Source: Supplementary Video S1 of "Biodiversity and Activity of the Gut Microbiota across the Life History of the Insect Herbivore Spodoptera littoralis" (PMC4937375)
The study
The authors sequence bacterial 16S rRNA genes (DNA) and 16S rRNA (RNA) from egg masses, larvae, pupae and adults of the moth Spodoptera littoralis (cotton leafworm), to ask which bacteria are present and which are active at each life stage.

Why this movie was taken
It illustrates the typical hatching process of the eggs, recorded with a video camera. The moth lays eggs in batches; the eggs are attached tightly to each other and covered with hair-like scales from the tip of the female's abdomen. It is a single colour view of part of an egg mass; no stain, fluorescent marker or treatment is mentioned. The paper does not say whether these eggs came from the laboratory rearing (23–25 °C, 16 h light, 8 h dark) or from the field. The bar in the frame is labelled "50 pixel", so the physical scale is not known. Frame interval and total duration are not stated, and no clock is printed.

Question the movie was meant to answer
What do the larvae do in and around the egg at the time of hatching, and how might this bear on where their gut bacteria come from?

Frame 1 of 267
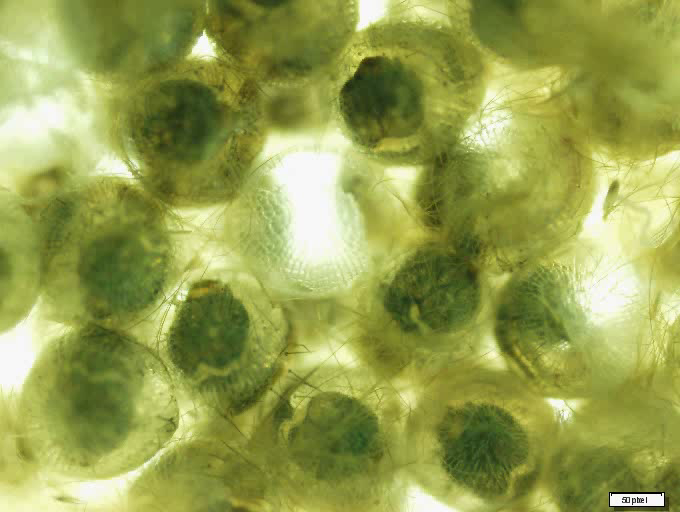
These Spodoptera littoralis eggs are at the end of embryonic development, most of them holding a fully formed larva ready to hatch. Each egg is enclosed by a chorion, the protein shell secreted by the mother's follicle cells, and the clutch is matted with scales from her abdomen, seen here as fine hairs between and over the eggs. Through the translucent shells, many larvae show a dark rounded body that I read as the tanned, pigmented head capsule, the "black-head" stage known from other moths; the paler body is probably folded around it.

Hatching has probably begun already. One central egg holds no larva, and light passes straight through, revealing the ribbed, net-like chorion; its brightest part, with an irregular edge, may be an exit hole, although a single frame cannot show how it formed.

In other caterpillars, the larva cuts the chorion with its mandibles, crawls out and often eats some of the shell. That matters here because shell and scales carry whatever microbes the mother or surroundings left on them, so chewing could be a first oral route into the gut. The movie can show contact and feeding, but not bacteria or their transfer.

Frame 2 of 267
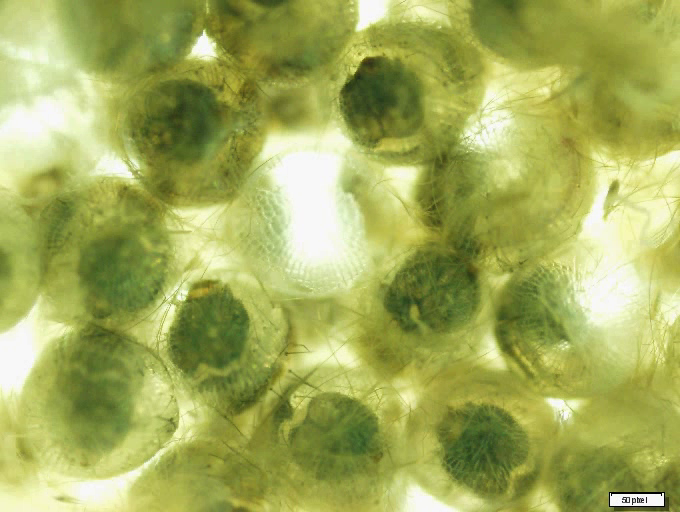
The larvae made no clear hatching move in this interval. Each dark, rounded body, read as a head capsule, keeps its position inside its shell, and neither the bright gap in the empty central egg nor its ragged edge has grown. Slight sharpening of fine texture is most likely video compression rather than movement.

This stillness does not mean the larvae are inactive. The frame interval is unknown and may be very short, and larvae of other moths alternate bouts of chewing or body movement with pauses before they emerge. The unchanged edge of the central egg shows no sign of a larva feeding there now, so if it is an exit hole, it was made before the movie began. Nothing so far shows larvae eating shell or scales, so the proposed oral route for bacteria remains untested.

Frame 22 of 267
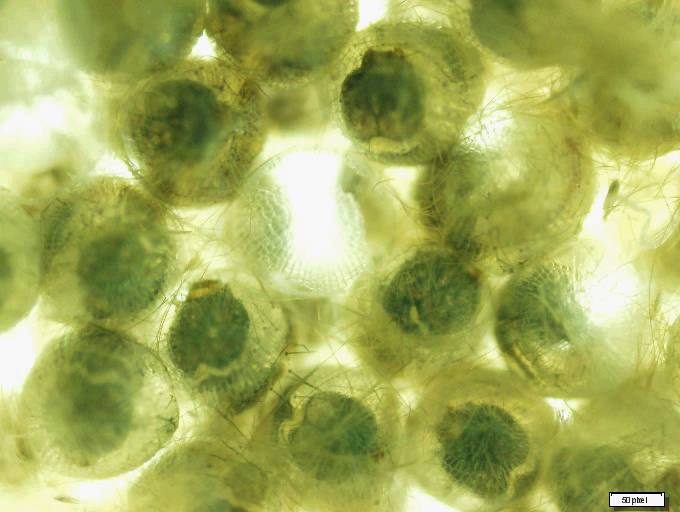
At least three larvae are now moving inside closed shells. The larva in the egg just above and beside the empty central shell rocks its head: its capsule makes small back-and-forth turns while the dark, uneven projection on its upper edge rises, sinks and rises again. A faint Y-shaped line on the capsule, probably the epicranial suture, has its stem toward the pale band that I take to be the neck. This supports the head-capsule reading and puts the mouthparts at the projecting edge. The larva is probably working its mandibles and labrum against the shell, although shifting within a tight shell could look similar, and no cut is visible.

Two larvae out of contact with the empty shell also move. They lie on either side of a still larva that has a brown tip at one pole. One nods in two slow strokes, its wavy pale neck band clearing and fading. The other makes quicker nods, its pale neck band widening and narrowing, and then stops. Effort is therefore already spread through the clutch, but it is not shared by every egg. The empty shell's edge is unchanged, and ingestion is not shown.

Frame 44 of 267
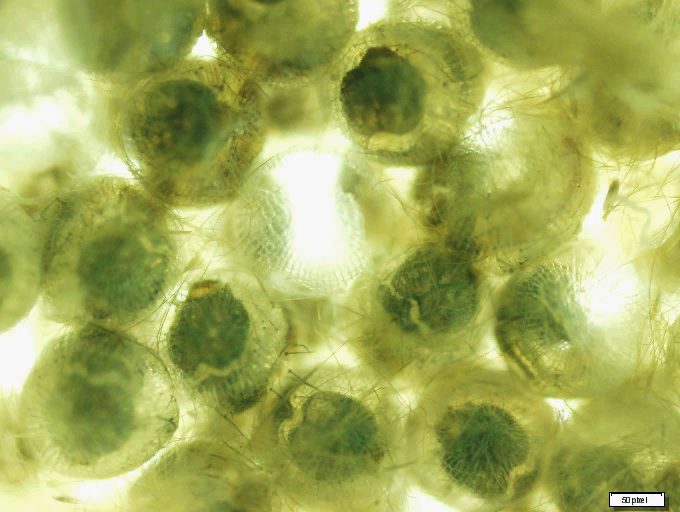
The larva above the empty shell has pushed its head forward and is holding it there. Early in this interval the capsule moves toward the mouth end and the pale neck area behind it widens by roughly a tenth of the head's width, while the mouth end settles from a broad, jagged row into a dark, flat-topped knob close to the shell. Neck muscles, perhaps with blood pressure, probably hold the jaws against the chorion. No opening in the shell is visible.

Two neighbours below and beside it have also started to move. In the one just below and to the side of the empty shell, pale creases shift and lengthen across the dark body. In the paler egg above that one, brownish and pale patches change along the edge nearest the empty shell, probably as the larva turns inside. The slow nodder beyond the brown-tipped larva continues its strokes, while the quicker one on that larva's other side is resting.

Maternal vibration triggers synchronous hatching in a shield bug [PMC3909307], so jostling between touching eggs could matter here, but chance or equal age would explain this equally well. Several larvae remain still, and no shell eating is shown.

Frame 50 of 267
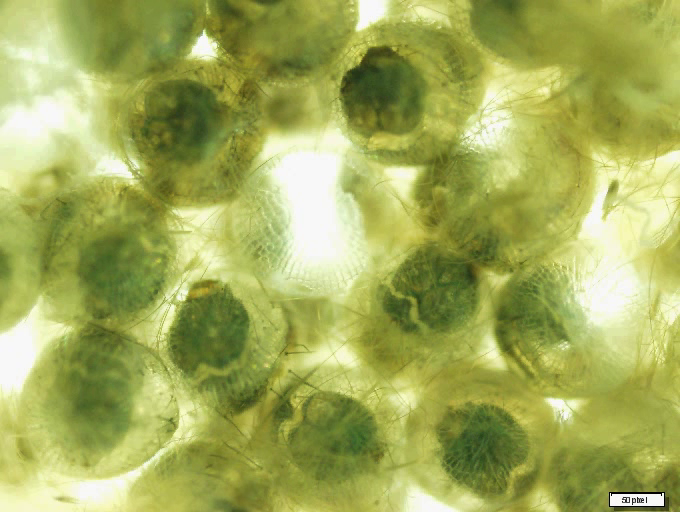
The larva below and beside the empty shell is still moving inside its intact egg. The pale line across its dark body goes from broken and kinked to a nearly continuous curve, while the body keeps its place, so the larva is flexing or rolling rather than advancing. Similar pale bands border the dark bodies in several other eggs. I would now guess that the "crease" is soft neck membrane between the hard head capsule and the plate behind it, exposed as the neck bends, although a head suture is possible.

In the paler egg above it, a dark patch slides quickly along the lower wall, past the contact with that neighbour and away from the empty shell, which fits a larva sliding around the inside of its shell. The two eggs touch, so one could be jostling the other, but both were already moving. The larva above the empty shell changes little because it is holding its head forward, with the pale neck area wide open. The slow nodder beyond the brown-tipped larva makes another stroke. No shell is breached and no feeding is visible.

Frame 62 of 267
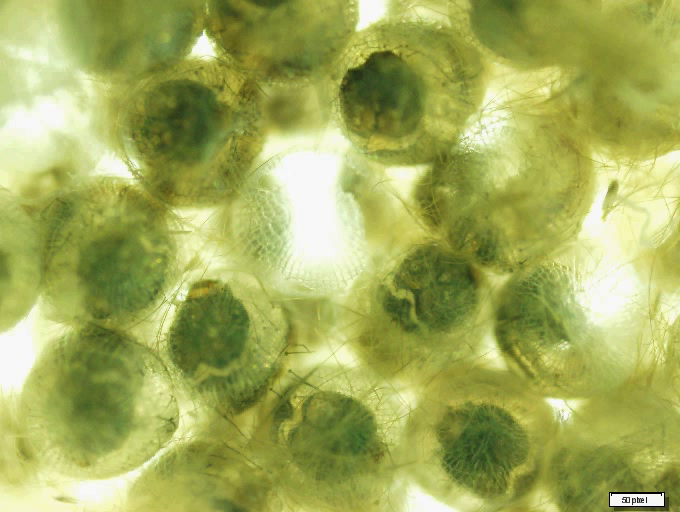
The larva above the empty shell is now letting its head settle back from the extension it had held. The pale neck area narrows by about a quarter of its width from near frame 55, the capsule shifts slightly away from the mouth end, and the mouth-end outline goes from a flat-topped knob to a lower, rounded, jagged edge. The jaws have been drawn back without any visible mark on the chorion.

In the paler egg, dark and brownish patches keep rearranging at the lower end, so the larva is probably shifting its body against the wall there. Which body part this is remains unclear. In the neighbour below, the pale band widens and becomes more wavy, as expected if soft membrane is exposed and folded by flexing.

The slow nodder continues, and in a blurred egg between it and the resting nodder a dark mass has begun to pulse every seven to nine frames, so another larva is working there. Such repeated effort in place could position the jaws or loosen the larva from its membranes, but neither is visible. Chorion ingestion is still not shown.

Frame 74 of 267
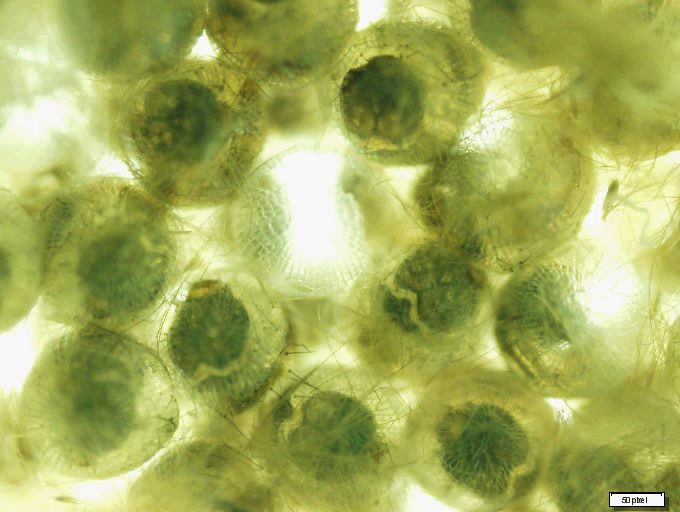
The larvae around the empty shell are still moving inside closed eggs, in reversible strokes rather than progress toward an exit. The larva above the empty shell lets its head sink a little further back, its pale neck area narrowing as the mouth end passes through jagged outlines and finishes almost smooth and rounded. The jaws have probably closed or tilted back out of profile, and no notch in the chorion is visible.

In the neighbour below the empty shell, the pale band bends into a sharper step, and late in the interval a brownish edge shows more fully on the opposite side of the dark body. A still larva nearby has a similar arrangement, with a brown tip opposite its pale band. This supports reading the band as neck membrane and the brown edge as mouthparts, brought into view as the head nods, though that remains a guess.

The paler egg's dark patch slides back along the lower wall toward its earlier place, so its turn is being undone. The slow nodder and the pulsing larva in the blurred egg keep their rhythms. Neither chewing through nor swallowing shell is shown.

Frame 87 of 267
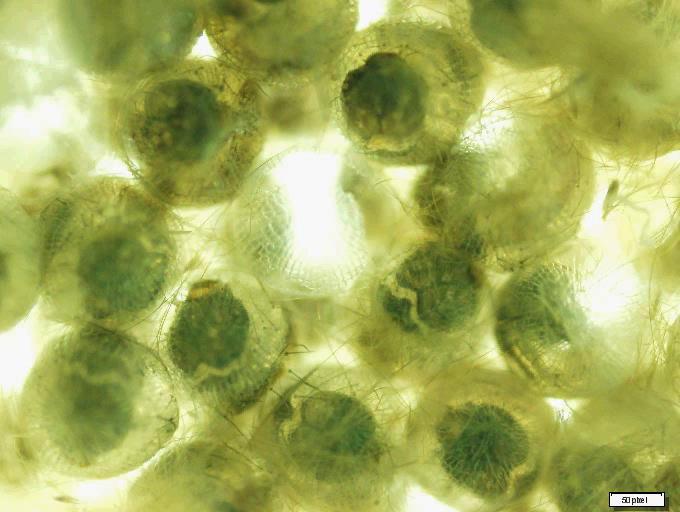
The larva below the empty shell makes the clearest head stroke so far. Its pale band widens as the large rounded capsule moves away from the small dark plate behind it, the opposite pole darkens, and both changes partly reverse by the end. Dark branching lines on the capsule resemble head sutures. This strengthens the reading of a head hinged on soft neck membrane at the prothoracic shield: two hard plates move relative to each other, and the mouth end changes with them.

The slow nodder beyond the still, brown-tipped larva continues its regular strokes, its faint pale band clearing and becoming wavier as the neck bends. It has kept this up since early in the movie, and its egg does not touch the central shell, so its activity need not depend on neighbours there.

The larva above the empty shell tilts its head slightly, and its smooth mouth end begins to roughen again, so the earlier closure was temporary. No shell is cut and no swallowing is visible.

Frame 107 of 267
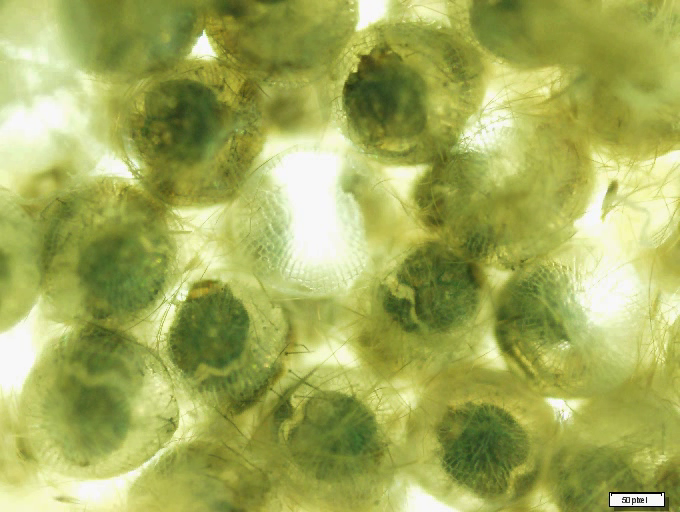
The larva above the empty shell has begun another bout of jaw and head movement, and its mouthparts may now be working directly on the chorion. Its compact, bumpy mouth end breaks up into separate dark points with pale gaps, most clearly in the later part of the interval, while the capsule tilts and its suture becomes less distinct. This fits mandibles opening as the neck draws the head back slightly. A pale, scalloped shell margin now shows beside the points. It could be a freshly bitten edge, but it could equally be sculptured chorion uncovered by the tilting head, and no clear hole or swallowing is visible.

The slow nodder keeps moving: its pale band broadens and shifts relative to the dark head, supporting true neck flexing. On the other side of the brown-tipped larva, the quicker nodder ends its long rest near frame 95 and resumes short neck strokes every five or six frames. The larva below the empty shell makes only small adjustments at its neck fold, and the paler egg's contents still shift slightly. All remain enclosed.

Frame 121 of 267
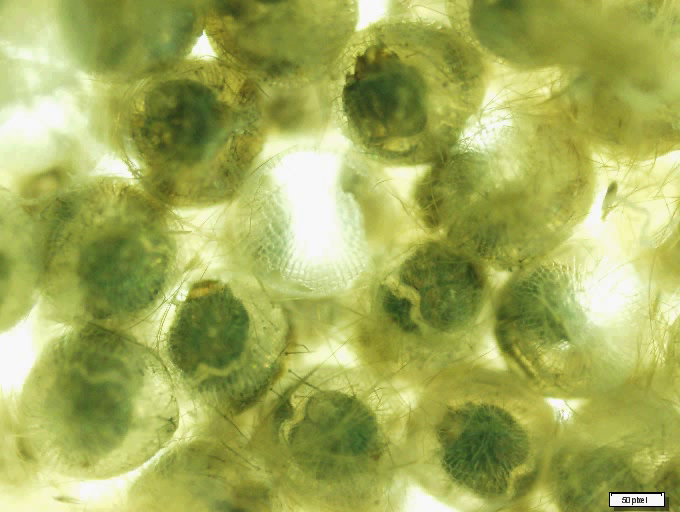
The larva above the empty shell is rolling its head while it works its mouthparts beside the same patch of chorion. The suture swings to a slant and one rear cheek of the capsule now bulges more than the other, as the pale neck area shrinks on the opposite side. Meanwhile the dark points close into a compact brownish mass, reopen, and end as a taller, ragged row with a pale gap, like a pair of mandibles parting. Turning the head would let the jaws meet the shell at a new angle. The pale, scalloped shell margin stays in much the same place through these strokes, so it probably belongs to the shell, but it has not clearly widened. A bitten edge remains no more certain than natural chorion sculpture.

The larva below the empty shell nods again: its head moves away from the plate behind, its neck band broadens and the opposite edge darkens, before both begin to reverse. The slow nodder makes another stroke, with a small brown spot showing at its far pole when the head is forward. The quicker nodder keeps up short strokes, and the paler egg's contents shift. No larva emerges, and swallowing is still not visible.

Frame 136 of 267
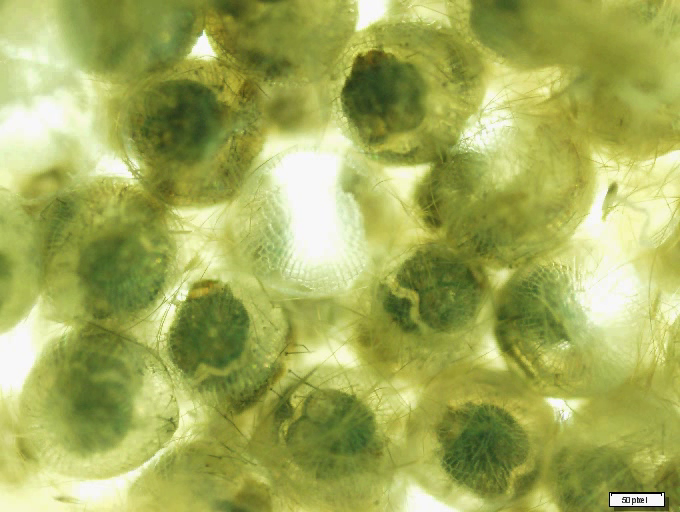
The larva above the empty shell opens and closes its mouthparts twice and still has no exit. Its tall, ragged mouth end draws into a compact brown row near frame 128, opens again into two brown lobes near 134, then drops to a lower, compact edge. The pale neck area is narrowest while the mouth end stands tall and widens as it closes, so the head probably draws back as the jaws open and pushes forward as they shut. A nod that tips the mouthparts in and out of profile could look similar. The adjacent chorion shows no widening gap.

The slow nodder makes its strongest strokes so far, its head drawing well back from the shell near frames 125 and 135 and reaching forward between them with a brown spot at its mouth end. In the larva below the empty shell, the capsule draws back slightly toward the plate behind and the dark patch at its presumed mouth end gives way to a brown rim. The blurred egg between the two nodders now turns its dark contents rather than pulsing them.

The empty shell's ragged edge remains unchanged, so neighbours are not visibly feeding on it. Swallowing of chorion, the step needed for an oral bacterial route, remains unseen.

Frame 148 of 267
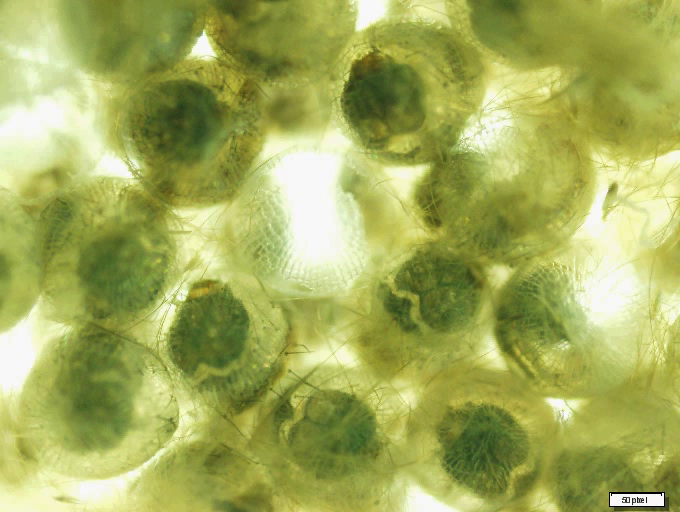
The larva above the empty shell completes another jaw and head stroke, and the order of its parts is clear. The head is furthest forward near frame 139, with the pale neck area wide and the mouth end compact. The neck area then narrows as the mouth end rises into a broader reddish-brown mass with a ragged edge near 144 to 146, before the mouth end begins to lower again. Head back with jaws open, then head forward with jaws shut, is how a biting stroke would look, although a roll or nod of the whole head still fits. The mouthparts stay beside the same patch of chorion, with no widening gap visible.

In the larva below the empty shell, the head extends once, near frames 141 to 143: the neck band broadens and the presumed mouth end darkens, then both reverse and a brown rim returns. The slow nodder is at its most vigorous, its head withdrawing far enough by frame 148 to hide the brown spot at its mouth end. The quicker nodder keeps up short strokes. No larva has broken through, and neither shell eating nor swallowing is visible.

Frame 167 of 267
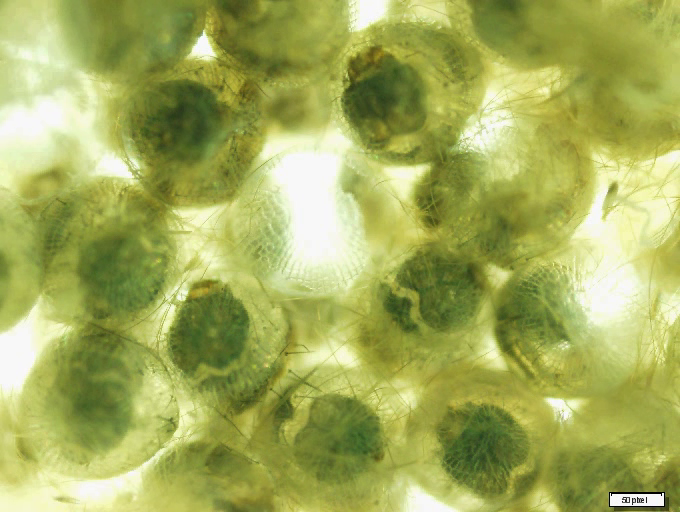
The slow nodder beyond the brown-tipped larva has stopped: it makes one last large stroke near frame 159 and is still by the end of the interval. The quicker nodder on the other side of the brown-tipped larva goes on and now reaches further. Its pale neck band widens, narrows and widens again, ending broader than before as the capsule shifts away from the plate behind, while a small reddish-brown tip, probably mouthparts, shows more clearly at the far pole. One larva pausing as another intensifies argues against a rhythm shared across the clutch.

The larva below the empty shell gives the clearest support so far for a neck hinge: its band broadens as the opposite edge darkens, both subside, and both partly return. Muscles, probably with blood pressure, may be extending the head and pressing the jaws outward, though rolling remains possible.

The larva above the empty shell completes another stroke, its mouth end lowering and then rising into separate brown lumps, still without a widening gap beside it. The paler egg's larva is still shifting. No larva emerges, and chorion swallowing remains unseen.

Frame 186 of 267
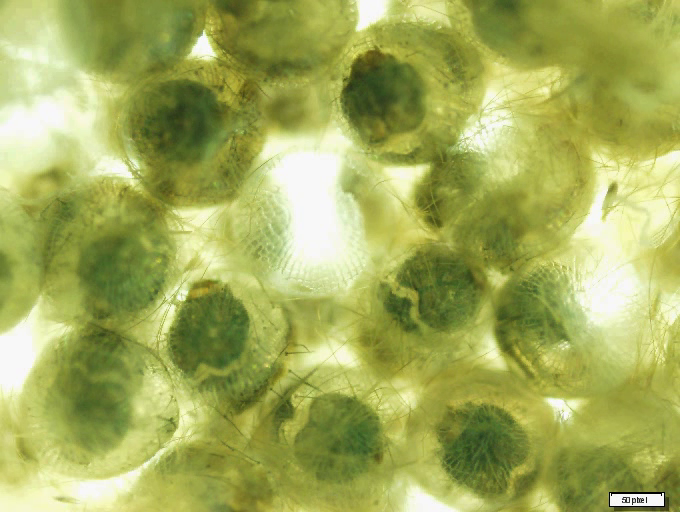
The larva above the empty shell has gone through another lowering and raising of its mouthparts without making an exit. Its brown lumps draw down into a low, dark edge as the head moves slightly forward and the pale neck area widens, then rise again as a taller reddish-brown mass with the head drawn back, then begin to settle. This repeats the earlier pairing of jaw and neck movement. The chorion beside the mouthparts shows no growing gap, so these strokes may be weakening or scraping the shell, or may not be cutting it at all.

In the larva below the empty shell, the head extends near frame 171: the neck band broadens, the capsule moves away from the plate behind and the presumed mouth end darkens. The head then draws back and a brown rim shows at that pole. The coupled changes favour a nod of the whole head over jaw movement alone.

The quicker nodder continues, with its neck gap generally wider than before, while the slow nodder stays still. The paler egg's dark contents shift again at its lower end, so that larva is probably still rolling. No larva emerges, and neither swallowing of shell nor feeding on the empty chorion is visible.

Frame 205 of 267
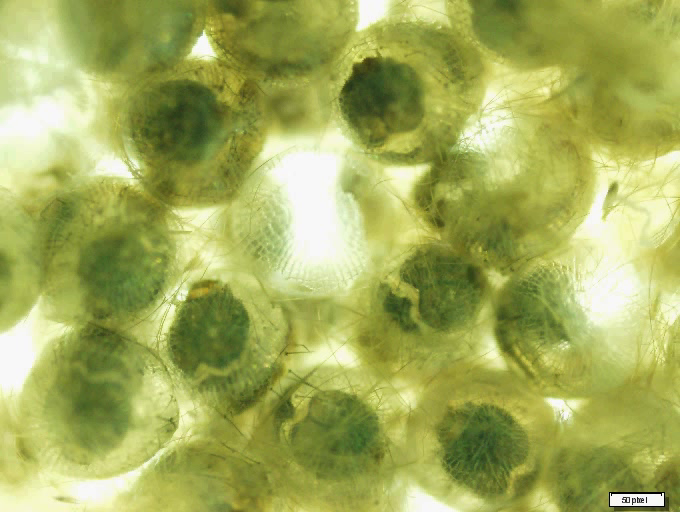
Four of the larvae followed here are flexing inside closed shells, and the slow nodder remains still, so effort is widespread but comes in bouts. None has broken through. In the larva above the empty shell, the tall reddish-brown mouth end sinks and rises again in smaller strokes, finishing as a low, dark row of lumps. Its jaws have probably closed or tilted inward, and the adjacent chorion shows no growing gap.

The paler egg shows the steadiest change: pale patches open within the dark area facing the empty shell, probably because the larva is sliding soft, unpigmented body past that wall. In the neighbour below, the head makes one extension near frame 191, with the neck fold broadening and the presumed mouth end darkening, then draws back to about where it began.

The quicker nodder extends its head further than before near frame 193, then briefly draws the capsule back toward the plate behind, narrowing its neck band as the interval ends. These strokes share no obvious rhythm with the other larvae. No shell is seen swallowed, leaving the oral bacterial route unshown.

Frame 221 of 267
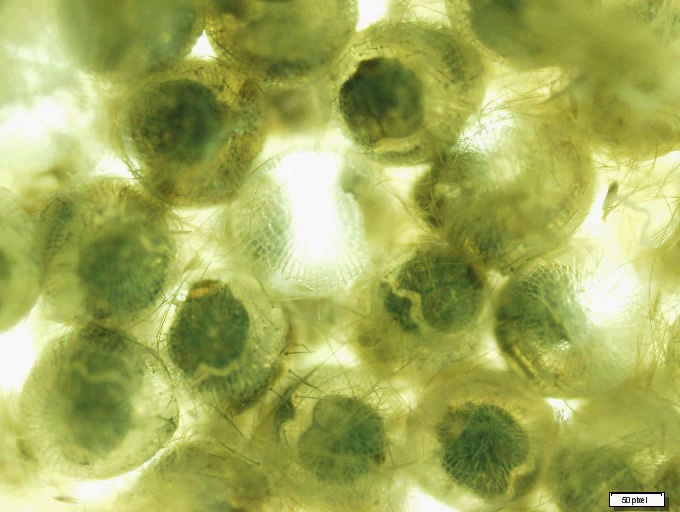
The larva above the empty shell has completed another full mouthpart stroke and is turning its head back upright, and its exit is still closed. Its low row of lumps separates, rises into a tall reddish-brown mass, drops, then flattens into a compact dark edge. As it settles, the dark Y-shaped suture comes back into view and the bulge on one side of the capsule disappears, undoing the roll the head had held since about frame 120. The adjacent chorion still shows no widening gap, so the change of angle has produced no visible exit.

The quicker nodder re-extends its head: the capsule moves away from the plate behind, the pale neck area broadens and the reddish-brown tip shows clearly at the far pole. Repeated extension and retraction fits a head driven along its neck hinge, presumably by muscle and blood pressure, better than a simple roll.

In the larva below the empty shell, the head extends near frame 207, with its neck fold broadening and its presumed mouth end darkening, and it then eases back only slowly. The paler egg's dark contents slide back toward the empty shell, and the slow nodder is still. Swallowing of chorion remains unseen.

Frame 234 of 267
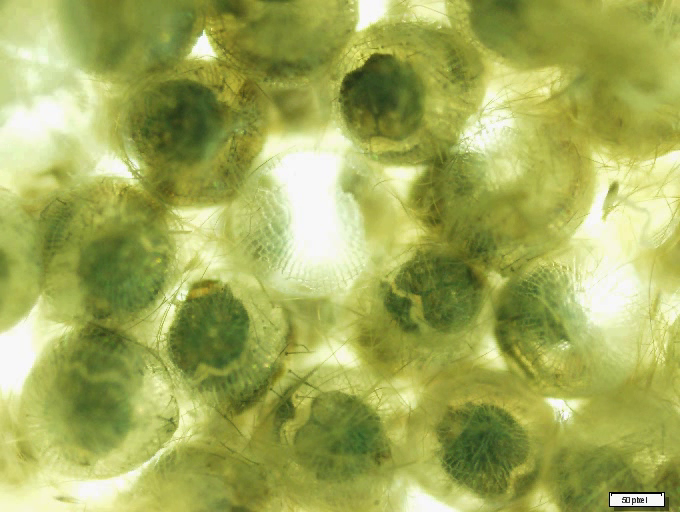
The larva above the empty shell finishes turning its head upright, makes one full jaw stroke and starts another, still without opening its exit. Its compact mouth end rises into a tall, ragged mass near frame 227, drops back to a low edge, then begins to rise again. Meanwhile the Y-shaped suture straightens and the pale neck area spreads into a broad, squared margin behind the whole head. The larva is probably presenting its mandibles and labrum to the shell at the angle it held before the roll. The adjacent chorion shows no widening gap.

The paler egg's larva has turned further: the pale and brown patches along its wall give way to a more even, dark, rounded contour facing the empty shell. A head capsule or pigmented body region may have rolled against the wall, but no suture or mouthparts identify it.

In the larva below the empty shell, the upper limb of the neck fold thins and the brown rim at the presumed mouth end becomes clearer, so the head is tilting slowly rather than making a sharp stroke. The quicker nodder narrows its neck gap again, consistent with another head retraction. No emergence or swallowing of chorion is visible.

